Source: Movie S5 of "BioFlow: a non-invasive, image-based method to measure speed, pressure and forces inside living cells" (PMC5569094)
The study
The authors built software that follows the motion of fluorescent material in films of living cells and, assuming the cell interior behaves as a viscous fluid, estimates velocity, pressure and forces throughout the cell. They test it on trophozoites of the parasite Entamoeba histolytica, which move in an amoeboid way.

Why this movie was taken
It applies the method to one untreated, freely moving trophozoite (the raw film is Movie S4). Grey is actin labelled with low-dose fluorescent Cytochalasin D (50 nM), imaged in one plane by spinning-disk confocal at full camera rate (50-100 ms exposure). The same film is shown three times side by side with computed overlays: a filled colour map in the middle (pressure, a scalar) and arrow fields on the left and right (velocity and force; which is which is not labelled). Overlays are calculations, not fluorescence; no colour scale is shown, and the last frame has no overlay. Scale bar 10 µm; no clock is printed.

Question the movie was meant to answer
How do the estimated pressure, velocity and force vary across the cell and over time as it moves?

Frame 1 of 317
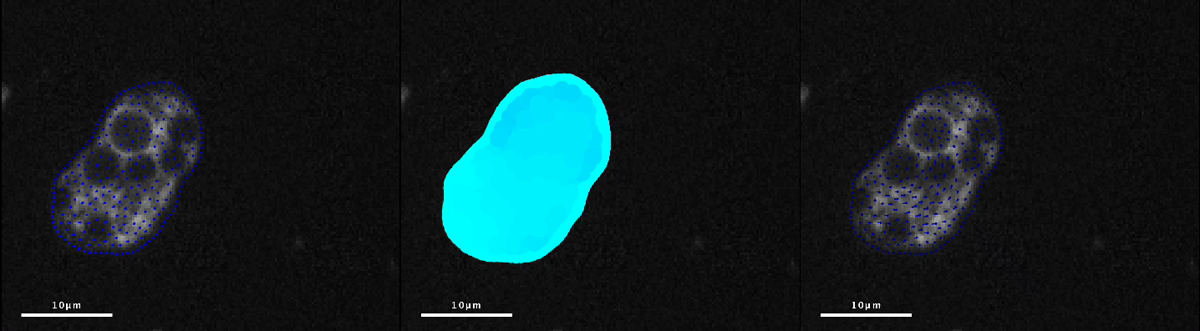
This Entamoeba histolytica trophozoite is a single amoeboid cell about 20 µm long, with a fluid, vacuole-crowded cytoplasm enclosed by a membrane and a thin actin cortex. From other work, myosin II contracts that cortex and raises internal pressure; where the membrane detaches or the cortex weakens, cytoplasm pushes out a bleb, and a new cortex then assembles beneath it. Pressure, flow and shape should therefore be coupled, which is what the calculation tests by treating the cytoplasm as a viscous fluid and inferring pressure and force from its motion.

At this moment the cell seems mechanically quiet. It has two rounded lobes joined at a shallow waist, with no clear bleb, so its front cannot yet be named. Labelled actin fills the cytoplasm between dark, round compartments, probably vacuoles that exclude it, rather than marking a strong continuous cortex. One compartment about 5 µm across has a bright rim; it could be a large vacuole or phagosome, or the nucleus. The arrows are barely longer than dots, suggesting slow estimated flow and small forces, and estimated pressure differs only slightly between the lobes. Without a scale, the map cannot say by how much, or which lobe is higher.

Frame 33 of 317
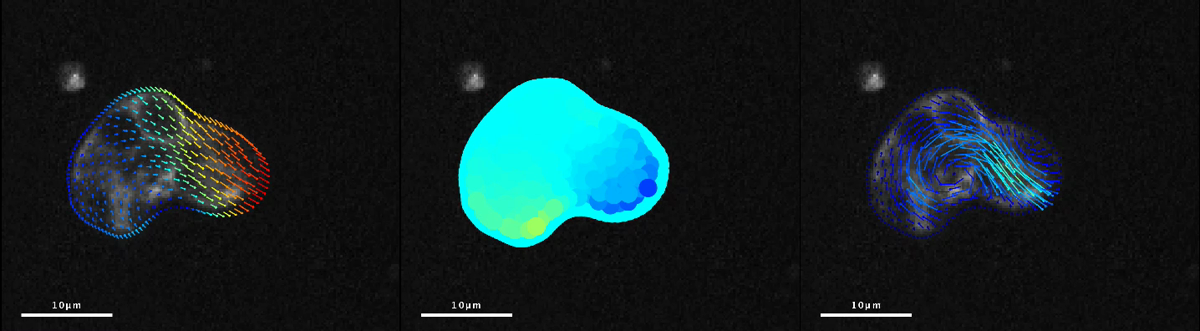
The trophozoite has broken its symmetry and is pushing out a broad, rounded protrusion from the side of its former upper lobe, which now defines a front. Cytoplasm streams from the opposite lobe, bends around the concave flank and enters the protrusion, carrying small ringed compartments with it. The left arrows are probably velocity, since the longest sit at the advancing edge.

A weak pressure gradient appears while the outline is still nearly unchanged. It then steepens sharply as flow accelerates and the front bulges; if warm colours mean high pressure, the rear is high and the tip low. That fits cortical contraction at the rear driving fluid toward a weaker or detached cortex, as in blebbing. However, pressure here is derived from the motion, so it cannot independently prove the cause.

The push comes in two pulses. Flow and the looping right-hand field, probably force, peak together as the bulge first forms; both ease, and flow then recovers at the tip while the rear barely moves. Rear pressure looks lower now, but the map jumps between neighbouring frames, so this need not mean that the drive is ending. The actin-bright edge at the exit is carried outward with a dimmer cap ahead of it, and a separate new cortex at the tip is not discernible.

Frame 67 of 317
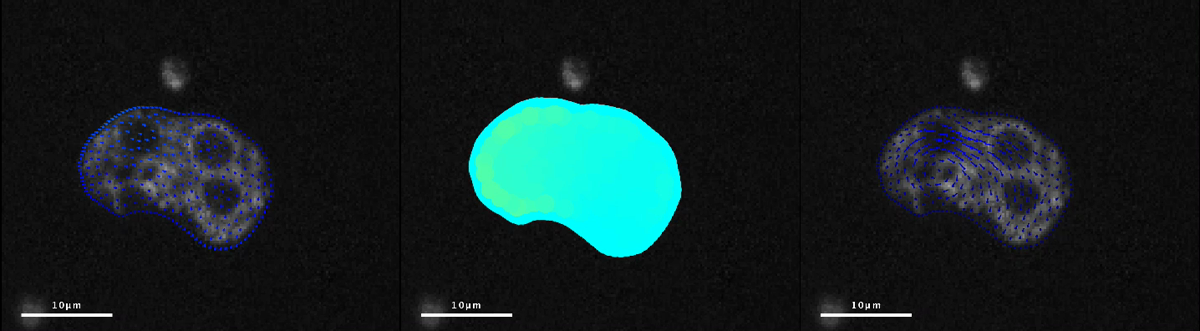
The trophozoite has finished this protrusion by moving its contents into it, so the narrow bulge is now a broad front lobe. Two large, dark, rimmed compartments show this bulk transport independently of the calculation: they travel from the rear lobe through the waist and end up side by side in the front. A third stays behind.

The tip slows sharply at first, yet calculated rear pressure climbs and force stays strong in the waist for a few frames while contents still squeeze through it. After a lull, a weaker push turns the tip toward the concave flank, again with high estimated rear pressure. The drive therefore continues in unequal pulses. Flow, force and the pressure difference then fall away together, as expected for a viscous fluid without a driving gradient.

The stop may reflect cortex rebuilt under the front membrane or relaxed rear contraction, but no distinct actin layer at the tip settles this. A twitch lasting about two frames has just crossed the cell, and slow motion with slightly raised pressure in the rear lobe now hints at another weak push.

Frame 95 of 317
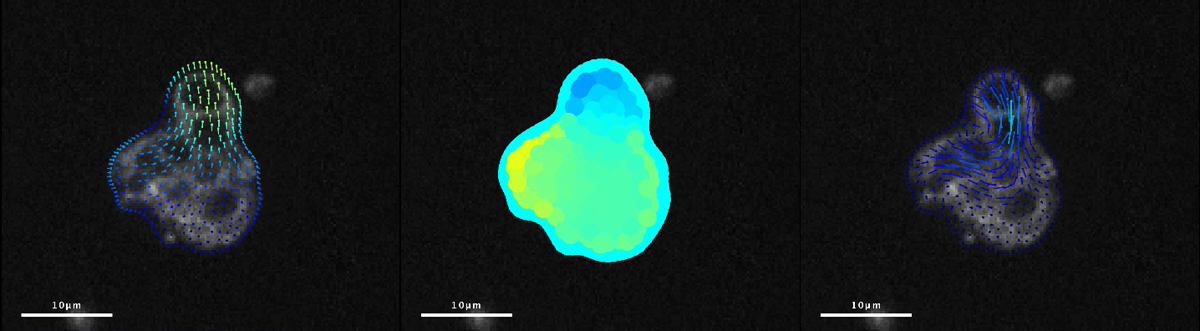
The trophozoite changes course. The push hinted at earlier arrives, but it feeds a new protrusion on the opposite side of the front lobe from the tip that stalled. First, a brief burst of motion sweeps the rear lobe, carries the compartment left there forward and partly fills the concave flank, then dies away. A faint low-pressure patch next appears at the future exit site while the outline there is almost smooth.

At the exit, the actin-bright edge then stays where it was for a few frames while dimmer cytoplasm swells beyond it. That pattern suits the membrane lifting off its cortex, as in *Dictyostelium* blebs, where the old cortex is left behind as an actin scar (PMC9037949). Rear pressure builds as the bulge lengthens, perhaps from stronger contraction, although it is still inferred from motion.

Extension is at first slow. Now flow is fastest at the tip and force peaks in the narrow neck, where cytoplasm is squeezed through and viscous shear should be greatest. A dark, bright-rimmed compartment fills the tip, so contents really are moving, but its rim cannot be told apart from any new cortex there. The rear lobe shrinks, probably supplying volume. A bright actin patch persists at the flank notch.

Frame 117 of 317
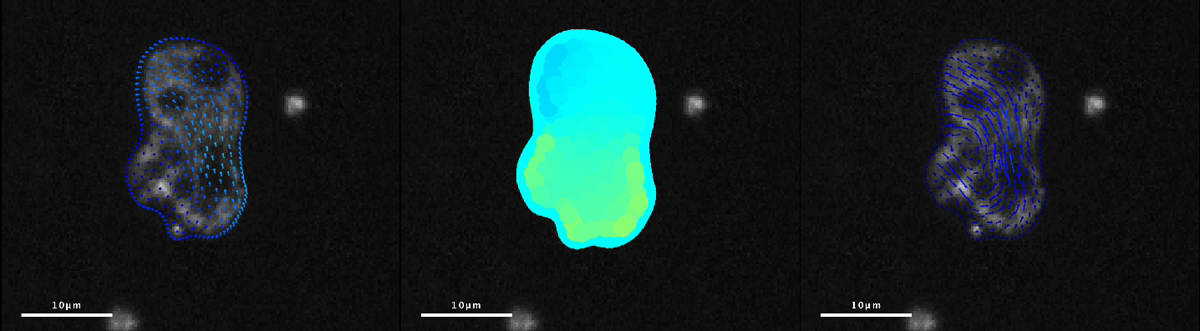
The trophozoite completes this protrusion in one fast surge and becomes a single elongated cell about 22 µm long, with the former bleb as a broad front. Flow peaks early along with force in the neck, and the tip then gains little length. The neck widens instead, and the shoulder beside it shrinks, probably supplying part of the volume.

At peak flow the rear pressure does not rise further; the difference grows because the front drops. It is greatest a few frames later, when the front is lowest and the rear rises only briefly. This weakens my suggestion that stronger rear contraction drives the late phase and favours low resistance at the front. However, viscous flow fixes only pressure differences, so the two remain hard to separate. The gradient also outlasts a near-complete pause in the arrows.

The deepest low then lies along one flank of the protrusion, and that side bulges sideways. A thin actin rim lines the opposite, stationary flank, about 1.3 to 1.4 times as bright as the cytoplasm inside it, while the bulging flank has no separate rim at first. This suits cortex holding one side, although a dark compartment behind the rim exaggerates it. Now slow flow resumes from the rear along the rimmed flank. Dark compartments occupy the front, confirming transport. The low has nearly gone, possibly as new cortex stiffens the front.

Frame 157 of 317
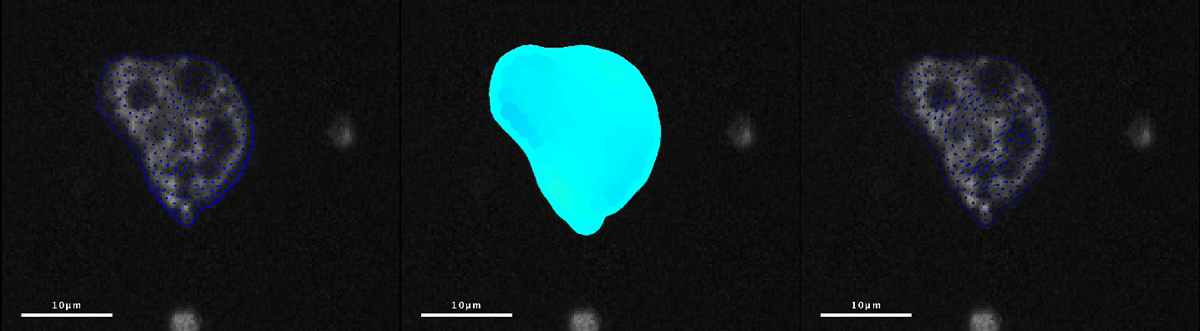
The trophozoite gives one more strong push, turns its front sideways, and then becomes mechanically quiet. Cytoplasm streams forward along one flank and curls across the front into its opposite corner, where a rounded lobe bulges out. At peak flow the rear pressure rises slightly while the front pressure drops, so rear contraction and low front resistance may both contribute. The front low deepens again here, so my suggestion that new cortex had already stiffened the front was premature.

The rear lobe narrows to a point as its contents move forward, giving the cell a clear front-rear axis. A bright actin spot sits at this tip through the push and later dims. It resembles a uroid, the contractile tail known in *Entamoeba*, though a focus change could also dim it.

Flow dies before the pressure difference fades to nearly uniform. Now two faint lows appear, beside the front lobe and on the opposite rear flank, which bulges slightly. No new direction is established.

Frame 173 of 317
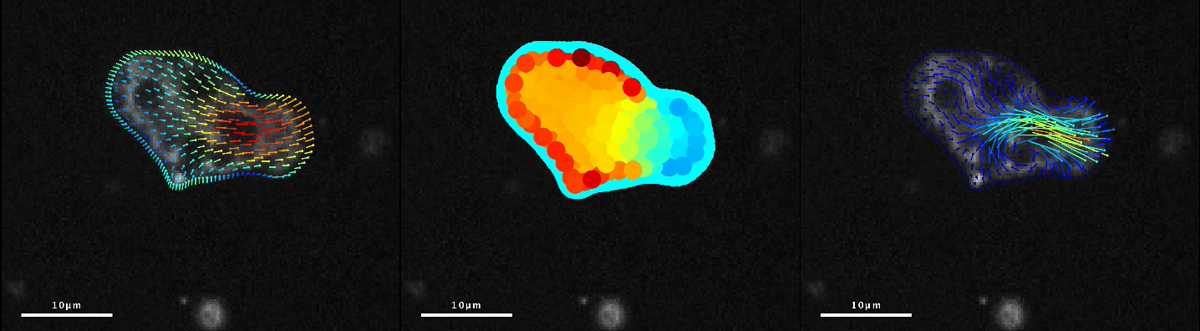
The trophozoite turns again, pushing a new front out of the flank that was bulging slightly. A faint low settles there first. The exit then gives fairly direct evidence of membrane detachment: a line of actin along the flank stays in place while dimmer cytoplasm swells about 3 µm beyond it, and the line breaks up within roughly six frames as the protrusion lengthens. In *Dictyostelium* blebs such a line is the old cortex, left behind as an actin scar (PMC9037949). Actin next gathers in patches behind the new edge, possibly as a new cortex. The other faint low disappears without producing a protrusion.

At first, estimated motion concentrates in the bulge and the pointed rear, which retracts toward the body. The actin spot at this rear tip brightens again as it does so, supporting a contractile uroid, although contraction itself is not measured. After a brief easing, flow surges: the former front lobe now supplies cytoplasm, and a large dark compartment is drawn into the neck, where velocity and force peak.

Estimated pressure jumps almost at once throughout the body, while the protrusion's low does not deepen. This favours a body-wide squeeze for the second push, with most of the pressure drop across the narrow neck, though absolute levels remain uncertain. The patchy maxima at the edge may be boundary effects of the calculation.

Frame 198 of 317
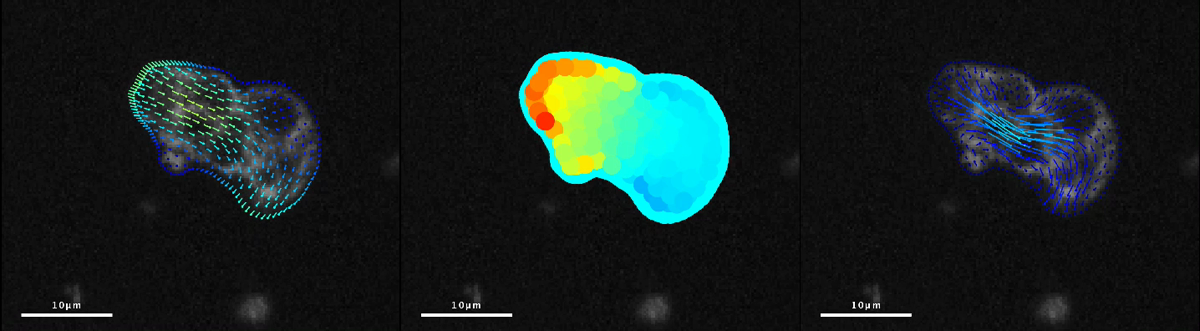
The trophozoite consolidates its new front and turns it again, while the former front lobe becomes the rear. The strong surge collapses almost at once and estimated pressure evens out with it. Two weaker pushes follow, separated by another lull. In the first, the lobe broadens and its deepest low settles at one corner; in the second, cytoplasm curls into that corner and it bulges out, while the opposite side of the front barely moves. This again suggests local cortex weakening or detachment choosing the exit.

Flow at the bulge then slows, but the former front lobe keeps retracting and emptying through the waist. Estimated pressure peaks along its trailing edge and force in the waist, both below the earlier surge. A large dark compartment now sits in the new front, confirming transport.

The actin-bright point has become a small, nearly motionless knob on the flank, so my reading of it as the contractile uroid does not explain this push. Contraction of the new rear is more likely, but unmeasured.

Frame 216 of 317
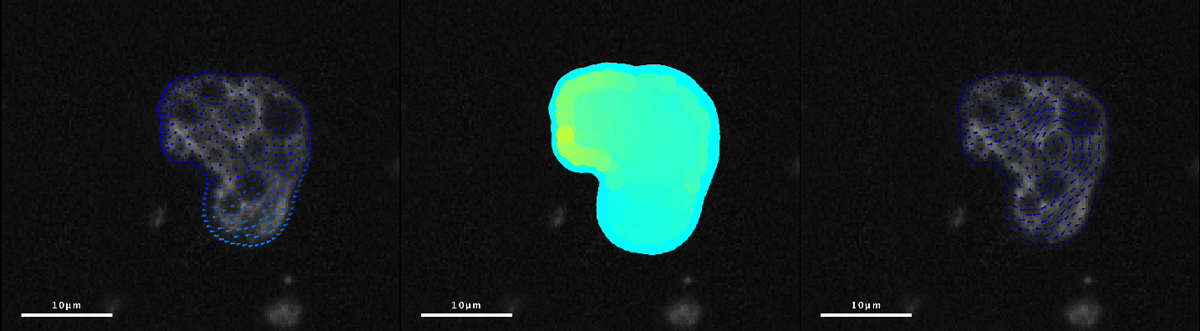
The trophozoite turns the corner bulge into a broad new front lobe, almost at right angles to its former axis, then nearly stops. After a brief lull, cytoplasm streams from the rear, bends around the concave flank and speeds up toward the tip in a pulsed push. The former front lobe, now the rear, shortens and rounds up, probably supplying much of the volume. A rimmed compartment moves from it into the mid-body, and a smaller one appears in the new lobe; the large dark compartment stays in the outer shoulder, so the stream passes beside it.

Estimated pressure rises along the rear edge as the push resumes, fitting renewed rear contraction. However, the front low is deepest when flow is slackening, in the lull and again at the end, and the whole map shifts up and down between pulses. That weakens my earlier body-wide squeeze, since only pressure differences are constrained. Now pressure is nearly uniform, with slow residual motion at the tip; cortex rebuilding could explain the stop, but none is resolved.

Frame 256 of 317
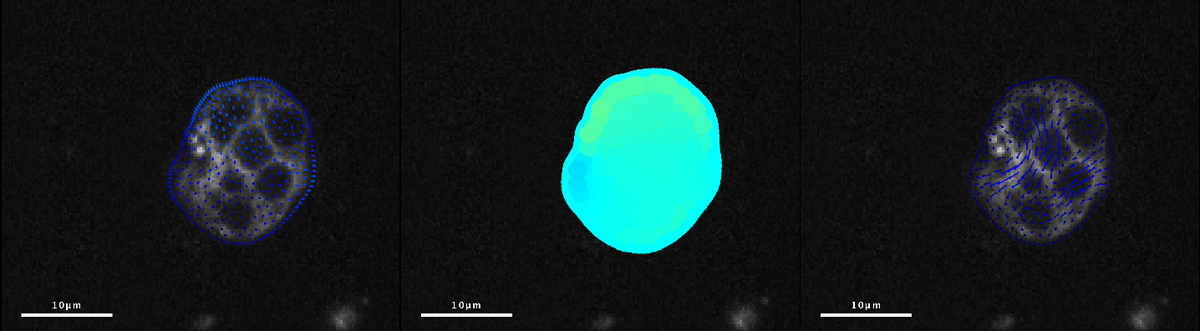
The trophozoite pulls in its rear lobe and rounds up, losing the bent front-rear axis it had. At first it is nearly still. Estimated pressure in the front lobe dips twice, yet its tip does not advance, so a low alone does not predict protrusion.

A faint low then settles on the front side of the notch, and a brief surge follows. Pressure rises along the retracting rear edge, cytoplasm moves into the mid-body, and force loops through it. The flank beside the notch bulges, filling the concavity, while the old tip stays put. This fits rear contraction driving fluid toward a softer flank, with the tip perhaps stiffened by rebuilt cortex, though none is resolved.

The surge has now eased, but the flank low persists and weak force still points across the cell there, so the next front could form at that site. Bright actin spots sit where the rear lobe folded in, possibly compacted cortex. Several large compartments fill the rounded body, although a focus change may sharpen them.

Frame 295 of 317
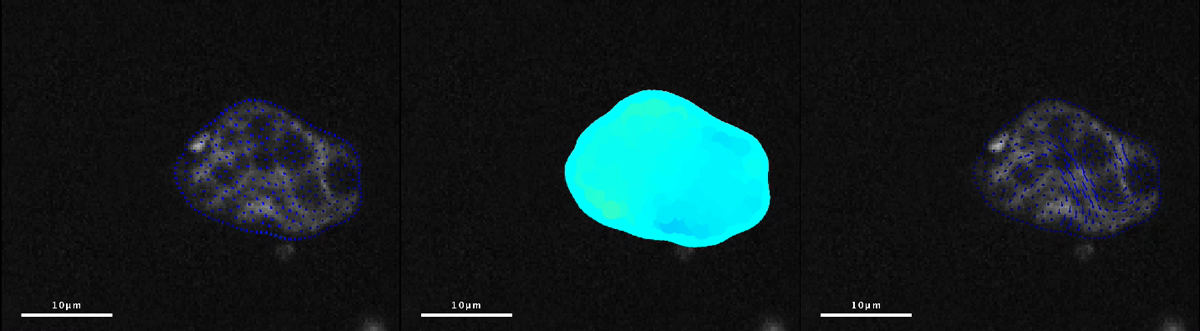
The trophozoite breaks out of its rounded state by extending a new front from the flank opposite the lingering low, so my suggestion that the next front could form beside the notch was wrong. Flow is fast in the first small bulge, where the deepest low sits while the rest of the cell shows little rise, fitting a locally weakened or detached cortex. After an easing, a broader push follows, with estimated pressure now higher through the body and along its edges, as rear and flank contraction would produce, although only differences are constrained.

The tip then veers along one side and slows. Force flares briefly where the body feeds the front while flow is still weak; a few frames later force and flow rise together in a short third push that widens the front. Both then fade with the pressure difference, so the early flare may mark contents squeezing past each other before the edge moved, or noise in the estimate. A dark compartment ends up at the tip, confirming transport, and the compacted bright actin stays at the opposite end, now the rear, consistent with a uroid-like role.

The cell is now about 20 µm long and nearly still. Faint lows flank the front, but earlier failures make them poor predictors of the next exit.

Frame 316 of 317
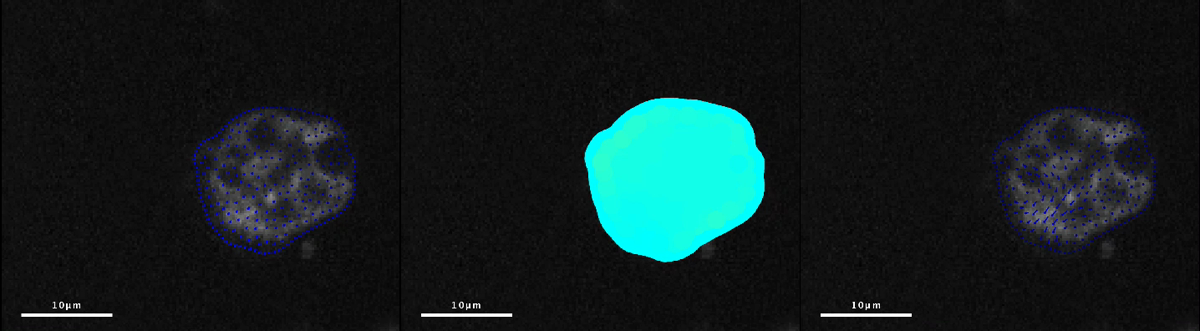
The trophozoite ends its latest protrusion with a short sideways push, then draws in its rear and rounds up to about 18 µm long, losing much of its front-rear axis. One of the faint lows beside the front deepens first, and that flank then bulges during a brief surge while the rear edge moves inward. Here the low did precede the exit, a partial exception to my view that such lows predict poorly. The whole map drops and recovers around this push, again suggesting a shifting baseline rather than a true change in cell pressure.

Flow fades quickly, but estimated pressure stays slightly higher along the retracting rear, compatible with cortical contraction there. A weaker movement then fills out the opposite flank, near the other low, with force concentrated just inside.

The compacted actin spot fades as the rear shrinks to a small knob, through disassembly, dispersal or a focus change. Pressure is now almost uniform and flow slow, with no new front established.

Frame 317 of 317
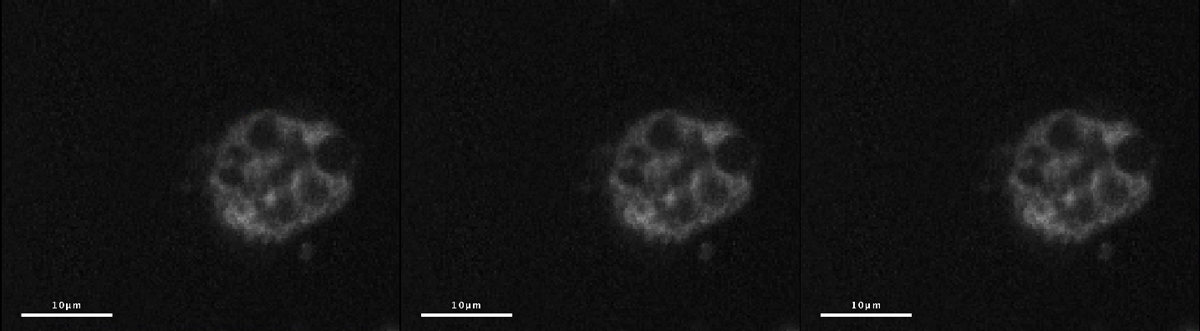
The trophozoite did not visibly change over this single frame: it remains rounded, with no new front, and its compartments and bright actin patches hold their positions. The absence of the overlays is not a loss of pressure or flow, as nothing was calculated here.

The uncovered actin shows a cytoplasm packed between dark compartments, probably vacuoles. One about 4 µm across presses against the cell edge, leaving only a faint rim outside it. Actin is brightest beside that compartment, in a small central spot and along the flank where force was last concentrated. That overlap could mean local contractile actin, but bright texture may also dominate the motion estimate.

No continuous cortex is resolved around the resting cell. Detachment is best supported at the two exits where an actin line stayed behind the bulging edge; cortical contraction and rebuilding remain inferences. The labelled body is only about 16 µm across, so my 18 µm estimate probably included the overlay's margin, although a dim, actin-poor edge could also lie there.

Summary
This *Entamoeba* trophozoite moves by pushing fluid cytoplasm into rounded, bleb-like protrusions. From other work, myosin II contracts the actin cortex and raises internal pressure, and cytoplasm escapes where cortex weakens or membrane detaches. No clock is printed; if frames play at the 50-100 ms exposure rate, the movie lasts roughly 16-32 s.

The cell starts quiet and two-lobed (frame 1), then extends a first front in unequal pulses (about 20-67). It opens a second on the opposite side of that lobe (95) and elongates (117). After another sideways push it pauses (157), then sends a new front from its flank in a surge with very high estimated body pressure (173). The old front becomes the rear and empties as the new front turns (198-216). The cell rounds up (256), protrudes from another flank in three pushes (260-295), and rounds again (316-317). Its centre ends about 16 µm from where it began. Dark compartments, probably vacuoles, travel into several fronts, confirming bulk transport. At two exits (about 82-86 and 160-166) an actin line stays in place while dimmer cytoplasm swells beyond it, as when a bleb's membrane leaves its old cortex behind.

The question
The movie answers this partly. In strong pushes, estimated pressure is higher in the rear or body and lower in the protrusion, velocity is highest at the tip or neck, and force concentrates along the stream into the protrusion, usually its neck (frames 23, 95, 173). Between pushes all three become weak and nearly uniform (1, 216, 316). Over the whole movie they rise and fall together with no consistent lag. Brief exceptions are pressure differences that outlast flow (about 110-113 and 136) and a flare of force at 288, before flow recovers at 292.

This assumes warm colours mean high values. The left arrows are probably velocity: their colour follows the speed of the actin texture in the raw film. Without a scale there are no magnitudes, and pressure and force are computed from motion, so they cannot independently show its cause. The cell's area in the imaged plane also grows about 15% during the first protrusion and shrinks during rests, so some cytoplasm probably moves across the plane, which a single-plane film does not capture. The whole map also shifts between neighbouring frames, so absolute levels should not be read.

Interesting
1. A faint estimated low preceded bulging at some exits (before 95 and 173), where the actin line was then left behind, but other lows produced nothing. Detachment at these exits is fairly well supported; whether the low predicts it, or is merely early motion, is uncertain. Image membrane and cortex markers together, and locally ablate the cortex to see whether it sets the exit.

2. Polarity is quickly reassigned: the front before 173 is the rear by 198, while the bright actin tip becomes an idle flank knob. Compacted actin may therefore be a remnant of retraction rather than the contractile motor, although in other work the rear uropod of this species concentrates actomyosin (PMC10217974). I am fairly sure of the reversal, unsure of its meaning. Track myosin II with actin in three dimensions, and inhibit contraction.

3. Large compartments squeeze through narrow necks, one during one of the fastest flows (173). They could obstruct flow and break the uniform-fluid assumption. Transport is clear; its mechanical effect is a guess. Compare tracer-bead flow in cells with few and many vacuoles.

